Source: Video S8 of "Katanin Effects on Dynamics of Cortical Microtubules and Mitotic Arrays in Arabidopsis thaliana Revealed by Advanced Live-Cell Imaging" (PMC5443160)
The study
The authors film microtubules in living interphase and dividing epidermal cells of Arabidopsis seedlings (7-10 days old), comparing wild type (Col-0) with ktn1-2, a mutant lacking the microtubule-severing protein KATANIN 1.

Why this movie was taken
It is the wild-type (Col-0) reference recording for cell division, with no treatment. It shows petiole epidermis, with two dividing cells in the field among neighbouring epidermal cells. The plants stably express GFP-TUA6, a tubulin fusion that labels microtubules (green); there is no separate marker for DNA, membranes or cell walls. Single panel, spinning disc microscopy, 3D time-lapse; each Z-stack took 8.6 s. The clock printed at top left runs from 0 to 59 min (apparently min:s.ms) over 60 frames, so about 1 min per frame. Scale bar 10 µm.

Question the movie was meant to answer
How do the microtubule arrays of the two dividing wild-type cells change in form, position and orientation over the recording, and how long does each change take?

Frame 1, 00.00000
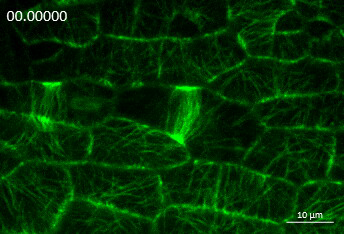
In these petiole epidermal cells, GFP-TUA6 marks microtubules, the tubulin polymers that cells rearrange to switch from guiding wall growth to dividing. Interphase cells keep their microtubules just beneath the plasma membrane, where they guide cellulose deposition. In plants generally, a cell entering division gathers them into a preprophase band, a cortical ring that predicts where the new wall will join the old one. The band then disassembles as a spindle separates the chromosomes, and a phragmoplast builds the cell plate outward toward the marked site. KATANIN severing helps remodel these arrays, so this wild-type recording sets the normal sequence and timing for comparison with ktn1-2.

Both dividing cells are now at the preprophase band stage, with cortex on either side largely cleared of microtubules. The central cell has a dense transverse band about 5 µm wide; the other cell's band is looser and splays to about 8 µm, so it is probably less mature, though focus could contribute. Each band is brightest at the side walls, probably because the ring turns down through the cell depth there and is seen edge-on. Beside the looser band lies a blurred, elongate patch of tubulin about 6-7 µm long, with a dim interior. It could surround a nucleus or be a spindle in a deeper cell; without a DNA marker one frame cannot decide. Neighbouring cells keep dispersed interphase cortical arrays.

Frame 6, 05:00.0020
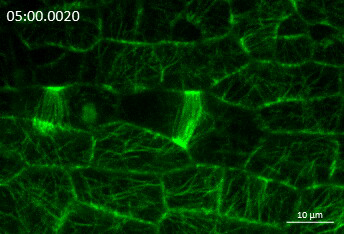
The preprophase band of the central cell is maturing: it narrows at its upper side wall from about 5.5 to 3.5-4 µm, mostly between 2 and 4 min, as loose microtubules along its flank disappear. Selective loss of microtubules outside the band, with bundling inside it, would sharpen the division-site mark. KATANIN severing could contribute, but this movie does not show severing. The band in the other cell persists with little narrowing, so the two cells are not in step.

The blurred patch beside that second band behaves like an anaphase spindle turning into an early phragmoplast, not like tubulin around a nucleus. It starts about 6.4 µm long along the cell axis with a dim interior, shortens to about 4 µm and brightens by 2 min, then shows two halves across a thin dark midline and by 5 min is wider across the cell (about 3.8 µm) than along it. Such an array would not normally coexist with an intact preprophase band, and it is blurred and lies within that cell's outline, so it probably belongs to a separate cell in the layer beneath. No membrane or DNA marker confirms this. Neighbouring cells keep reorganising their interphase arrays.

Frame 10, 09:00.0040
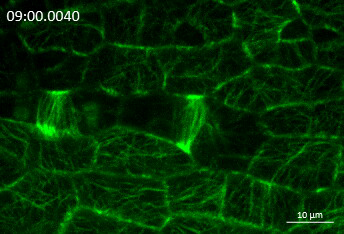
Both preprophase bands hold their positions, and neither cell builds a clear spindle, so both apparently remain in preprophase or prophase. The central cell's band stops narrowing, at about 4 µm along its upper side wall, while its middle becomes less dense and resolves into separate bundles. That could be early loss of microtubules, although a focus change could also do it. From the band's flank, faint curved microtubules reach about 5 µm into the cleared part of the cell and look different each minute. They are probably short-lived microtubules growing out from the band, perhaps toward the nucleus. The other cell's band stays broad and splayed, with loose strands along one flank, so it still looks less compact.

The deeper division beside that band continues: its presumed phragmoplast grows across the cell from about 3.8 to 4.7 µm by 8 min while staying about 3 µm thick, and its dark midline persists as it dims. That is the expansion expected while a cell plate is being laid down. A second faint pair of patches becomes visible on the band's other side by 8-9 min and may be another dividing cell in the layer beneath.

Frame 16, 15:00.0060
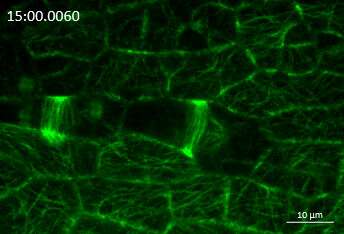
The central cell is probably starting to build its prophase spindle while its preprophase band persists. The microtubules beside the band, which looked short-lived before, now form a lasting array. By 11-13 min they converge on a bright focus about 3 µm from the band's flank, and by 15 min the focus has spread into a curved cap joined to the band by oblique strands. This fits microtubules gathering over one side of the nucleus, toward a future spindle pole, with bridges to the cortex that could help align the spindle. The nucleus is unlabelled and no matching cap is visible on the other side, so this remains an inference.

The band keeps dense parallel bundles, so the early loss I suggested at 9 min is not supported.

The other cell's band is now compacting: its splayed lower end shrinks from about 9 to 6 µm as loose flank strands disappear, but no similar cap appears. The two deeper arrays persist. The first separates into two patches at 10-11 min, and then mainly the one nearer the upper side wall remains, still split by a midline; its phragmoplast may be losing its centre, though a focus change could do the same. The second brightens as two patches on opposite sides of the epidermal side wall, so it ignores that wall and must lie beneath it.

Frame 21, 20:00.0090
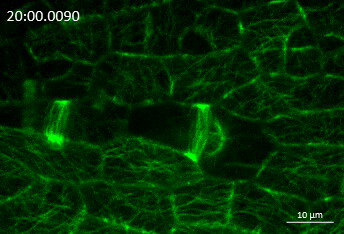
The central cell is organising its perinuclear microtubules into a smooth polar cap, which strengthens the prophase spindle reading. The loose, oblique array of 15 min draws into a discontinuous arc by 17-18 min. By 19-20 min it is a crisp crescent about 8 µm long, joined to the band by one or two short strands and enclosing a tubulin-poor space, probably one side of the unlabelled nucleus. New microtubules probably form at the nuclear surface and are bundled or aligned along it. The opposite cap is still not visible and may lie out of focus. The preprophase band keeps its width and parallel bundles, so cap assembly does not yet require its loss.

The other cell catches up in band maturation: its band narrows at the upper side wall from about 5.3 to 3.5 µm, mostly by 17 min, as flank strands vanish, and its lower end compacts too. It still shows no cap, so it remains behind the central cell.

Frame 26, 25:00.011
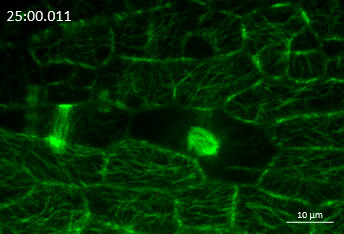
The central cell moves from prophase into mitosis, dismantling its preprophase band as it builds a spindle. Microtubules become visible on the opposite side of the presumed nucleus at 22 min, and by 23 min they and the first cap outline a rounded space about 8 µm across. The opposite cap either formed later or had been out of focus.

The band then collapses quickly: it thins at 23-24 min, and by 25 min only a faint remnant remains at the upper side wall. Meanwhile, the perinuclear shell contracts to about 6.5 µm and brightens, and between 24 and 25 min fibres fill its interior. This fits nuclear envelope breakdown, which would let microtubules reach the chromosomes, though neither is labelled. Tubulin freed from the band may feed the spindle. The young spindle straddles the former band plane, but its fibres lie oblique to the cell's long axis.

The other cell keeps its compact band without caps, so it still lags.

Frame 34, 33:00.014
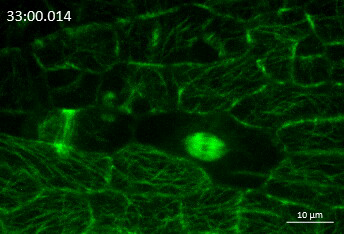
The central cell turns its oblique young spindle into a bipolar metaphase-like spindle and swings it toward the axis set by its preprophase band. The spindle lengthens from about 6.5 to 10.5 µm by 28-30 min, fastest before 28 min, and its tilt falls from roughly 35° to 10-15°. Since the band itself ran about 12° off exactly transverse, the spindle now lies nearly perpendicular to the former band plane. It stays over that plane although the band's remnant has gone, so alignment probably relies on persistent cortical marks or cell geometry.

By 32-33 min, the spindle shortens to about 9 µm, widens to about 6 µm and develops a dimmer transverse midzone. This suggests late metaphase or anaphase onset, but unlabelled chromosomes leave the exact stage open. No expanding phragmoplast is visible yet.

The other cell now enters the prophase sequence: a loose, curved array appears beside its band from about 30 min and reaches some 5 µm from it by 33 min. It resembles the central cell's early polar cap, about 18-20 min later, while the band persists.

In the neighbour between and above them, cortical microtubules gather into oblique bundles converging on one wall spot by 31-33 min, perhaps the start of a preprophase band. The first deeper phragmoplast now shows as two patches either side of the epidermal side wall, as a ring beneath it would, and the second fades.

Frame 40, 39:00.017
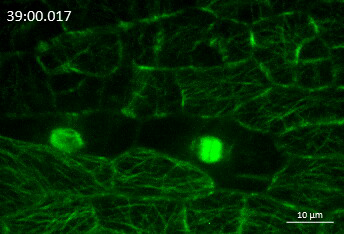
The central cell completes anaphase and begins building a phragmoplast. Its dim transverse midzone is still there at 34 min, so 32-33 min was probably late metaphase. From 35 to 37 min, the spindle narrows to about 4.7 µm and lengthens to about 9.7 µm, with bright polar ends around a dimmer interior that then fills in. This fits chromosomes separating while interzonal microtubules accumulate, though the chromosomes are unlabelled. At 38 min the polar arrays fade as the middle brightens. By 39 min, the cell has a compact double array about 5 µm long and 5.7 µm across, split by a thin dark midline where the cell plate probably starts to form. This comes about 14 min after its preprophase band collapsed.

The other cell sharpens its polar cap, then loses its band rapidly at 37-39 min as microtubules close around the opposite side. By 39 min, fibres fill a tilted oval about 7 µm long, suggesting nuclear envelope breakdown. It now trails by about 14 min, so its cap-to-spindle phase was somewhat faster.

The neighbour above them is assembling a preprophase band: its bundles now run from wall to wall as a faint transverse band, and tubulin along its upper side wall condenses to a patch about 3.7 µm wide by 39 min. This is band formation seen from dispersed cortical microtubules, the stage both dividing cells had already passed. Beneath the epidermis, the first phragmoplast's paired patches fade at 35-38 min, from disassembly or loss of focus.

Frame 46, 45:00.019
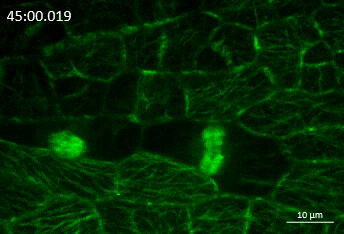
The central cell is building its new wall: its phragmoplast grows outward as a disc seen edge-on. It widens across the cell from about 5.7 to 10-10.5 µm, by roughly 0.9 µm/min to 42 min and only slightly slower, about 0.7 µm/min, afterward. The two microtubule sets stay apposed across a dark midline, probably where vesicles feed the cell plate. From 42 min the middle narrows and dims while the margins stay dense, so microtubules are probably being lost behind the advancing edge as they polymerise ahead of it. The centre is not yet cleared, so a full ring has not formed. By 45 min the lower edge is near its side wall, while a gap remains above; its new kink may reflect steering toward the cortical site.

The other cell forms a bipolar, metaphase-like spindle that lengthens to about 9 µm by 41 min, then shortens to 8 µm and widens to 6 µm. By 44-45 min its axis is tilted about 15° from the cell axis, nearly perpendicular to its own slanted former band. The central cell showed the same shortening before anaphase, which is not yet evident here.

The third cell's preprophase band sharpens, its upper wall patch narrowing to about 3 µm as microtubules elsewhere on its cortex thin out.

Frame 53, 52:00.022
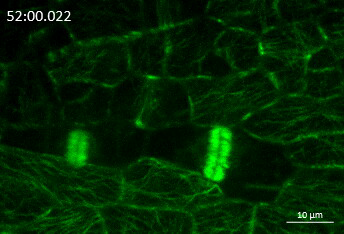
The central cell's phragmoplast reaches the side walls and stops widening. It grows from about 10.5 to 11.7 µm by 48 min, closing most of the remaining upper gap, then barely changes. The kink straightens as the array, exactly transverse when it first formed, comes to lie about 10° off that, within a few degrees of the former band plane. The expanding plate is probably being flattened and aligned as its edges engage the cortical site. Its narrowed middle refills by 47-48 min, and both microtubule sets brighten along the whole midline. My idea of early central microtubule loss is therefore not supported; renewed polymerisation or a changed focal section could explain the refilling. The cell plate is apparently still being served along its full visible width.

The other cell enters anaphase at 46-47 min: its spindle narrows to about 4.5 µm and lengthens to 9 µm, with a dim interior that fills by 48 min. By 50 min it has a compact phragmoplast with a midline. At first this array lies almost exactly transverse, then by 52 min it begins to slant toward the former band plane, as the central cell's did. It widens from about 5.5 to 8 µm by 52 min, matching the central cell's early rate, and trails by about 11 min.

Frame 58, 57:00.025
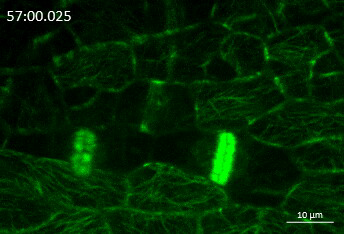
The central cell consolidates its full-width phragmoplast rather than dismantling it. The array stays about 11.6 µm across the cell, but thins along the cell axis from about 4.5 to 3.8 µm, mostly after 55 min. Its ragged outer flanks smooth out, and the two dense microtubule sets close around a thinner, straighter midline. Longer microtubules are probably being trimmed while bundles pack around the cell plate. KATANIN could contribute, but severing is not resolved. The array has held full width for about 9 min, so plate delivery or attachment may be unfinished; neither daughter visibly rebuilds a cortical array.

The other cell widens its phragmoplast from about 8 to 10.2 µm, mostly by 55 min, then slows as its edges near the side walls. The array dims and breaks into patches with a slight kink, recalling the central cell at 45 min, some 12 min earlier. Since that cell later refilled its array, this patchiness may reflect transient microtubule turnover or focus, not disassembly.

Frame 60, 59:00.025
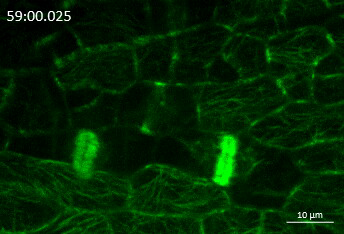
The central cell's daughters are probably starting to rebuild microtubules outside the phragmoplast, a first sign of leaving division. A faint arc appears on one flank at 58 min. By 59 min a loose mesh and short strands lie on both sides, several micrometres from the plate. They may form around the re-forming daughter nuclei, which are unlabelled, though a focus change could also reveal them. The phragmoplast stays about 11 µm across but thins slightly to about 3.3 µm, and a notch and slight kink appear in its upper half by 59 min. It has persisted for 20 min without clear disassembly, so the movie does not show how long its removal takes.

The other cell's patches even out into two continuous microtubule sets around a visible midline, at nearly constant width (10.2 to 10.6 µm), supporting transient patchiness.

The neighbour between and above them keeps its preprophase band, about 20 min after it became recognisable. The band's face is diffuse, but both wall ends stay bright, the upper one about 2 µm wide, and the cortex alongside holds few microtubules. A small bright focus lies beside it, possibly an early perinuclear array; no cap or spindle has formed, so this cell is probably still in preprophase or early prophase.

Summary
These petiole epidermal cells divide by reusing tubulin in successive microtubule arrays: a cortical preprophase band, a spindle and a phragmoplast. The central cell narrows its band from about 5.5 to 4 µm by 5 min, then gathers microtubules on one side of the presumed nucleus (11-20 min) and on the other at 22-23 min. Its band collapses at 23-25 min as fibres fill the perinuclear space, suggesting nuclear envelope breakdown. The spindle swings until nearly perpendicular to the former band, probably enters anaphase at 35-37 min, and gives way to a phragmoplast by 39 min. This reaches the side walls by 48 min and persists to 59 min. The second cell repeats the sequence: it loses its band at 37-39 min, enters anaphase at 46-47 min, has a phragmoplast by 50 min, and nearly reaches its side walls. Its lag shrinks from about 14 to 11 min. A third epidermal cell assembles a preprophase band from about 31 min and keeps it to the end. Blurred arrays beneath the second cell show one deeper division, probably from anaphase at 0 min to a phragmoplast by 2-3 min, and perhaps another. Other neighbours keep interphase arrays. Chromosomes, nuclei and severing are not labelled, so those steps remain inferred.

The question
The movie answers this for most of the sequence in the two main cells, but both ends are missing there.

| Stage | Central cell | Other cell |
|---|---|---|
| Preprophase band | at least 25 min (0, 15 min) | at least 37-39 min (0-33 min) |
| Visible cap to spindle | about 14 min | about 9 min |
| Spindle to phragmoplast | about 14 min (33 min) | about 11 min (45 min) |
| Phragmoplast expansion | about 9 min (45 min) | at least 9 min |
| Phragmoplast persistence | at least 20 min (59 min) | at least 9 min |

Bands run about 12-15° off exactly transverse. Late metaphase spindles lie at a similar tilt from the cell axis, so nearly perpendicular to the bands. Phragmoplasts start transverse and then slant toward the band planes, ending near the former band sites. In the third cell, dispersed cortical microtubules become a recognisable band in about 8-10 min (31 to 39 min). Phragmoplast removal is not shown in the epidermis; the deeper phragmoplast fades at 35-38 min, which could be disassembly or loss of focus.

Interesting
1. Both cells gather perinuclear microtubules visibly on one side first, in opposite directions along the tissue. Off-centre nuclei or unequal nucleation could cause this. Confidence is low to moderate, because the second cap could be out of focus. Imaging full stacks with nuclear-envelope and γ-tubulin markers would test it.

2. The spindles' tilt is mostly not an error: it matches the slant of each cell's preprophase band. The central spindle forms about 35° off the cell axis and turns to 10-13° by metaphase, close to its band's normal at 12°; the other reaches about 15°, matching its band. Early phragmoplasts lose this slant and then regain most of it while expanding, ending within about 1° (central) and 5-7° (other) of the band planes. Division-site memory could guide both steps, or cell geometry could. Confidence is moderate, with two cells measured in projection. Tracking angles with a division-site marker such as POK1 or TAN1, in wild type and ktn1-2, would test guidance and KATANIN's role.

3. The third cell's new band has its lower end about 2 µm from the wall between the dividing cells, perhaps avoiding a four-way junction. The band is clear; the avoidance is a low-confidence guess. Longer imaging with membrane and cell-cycle markers would show whether it divides there.

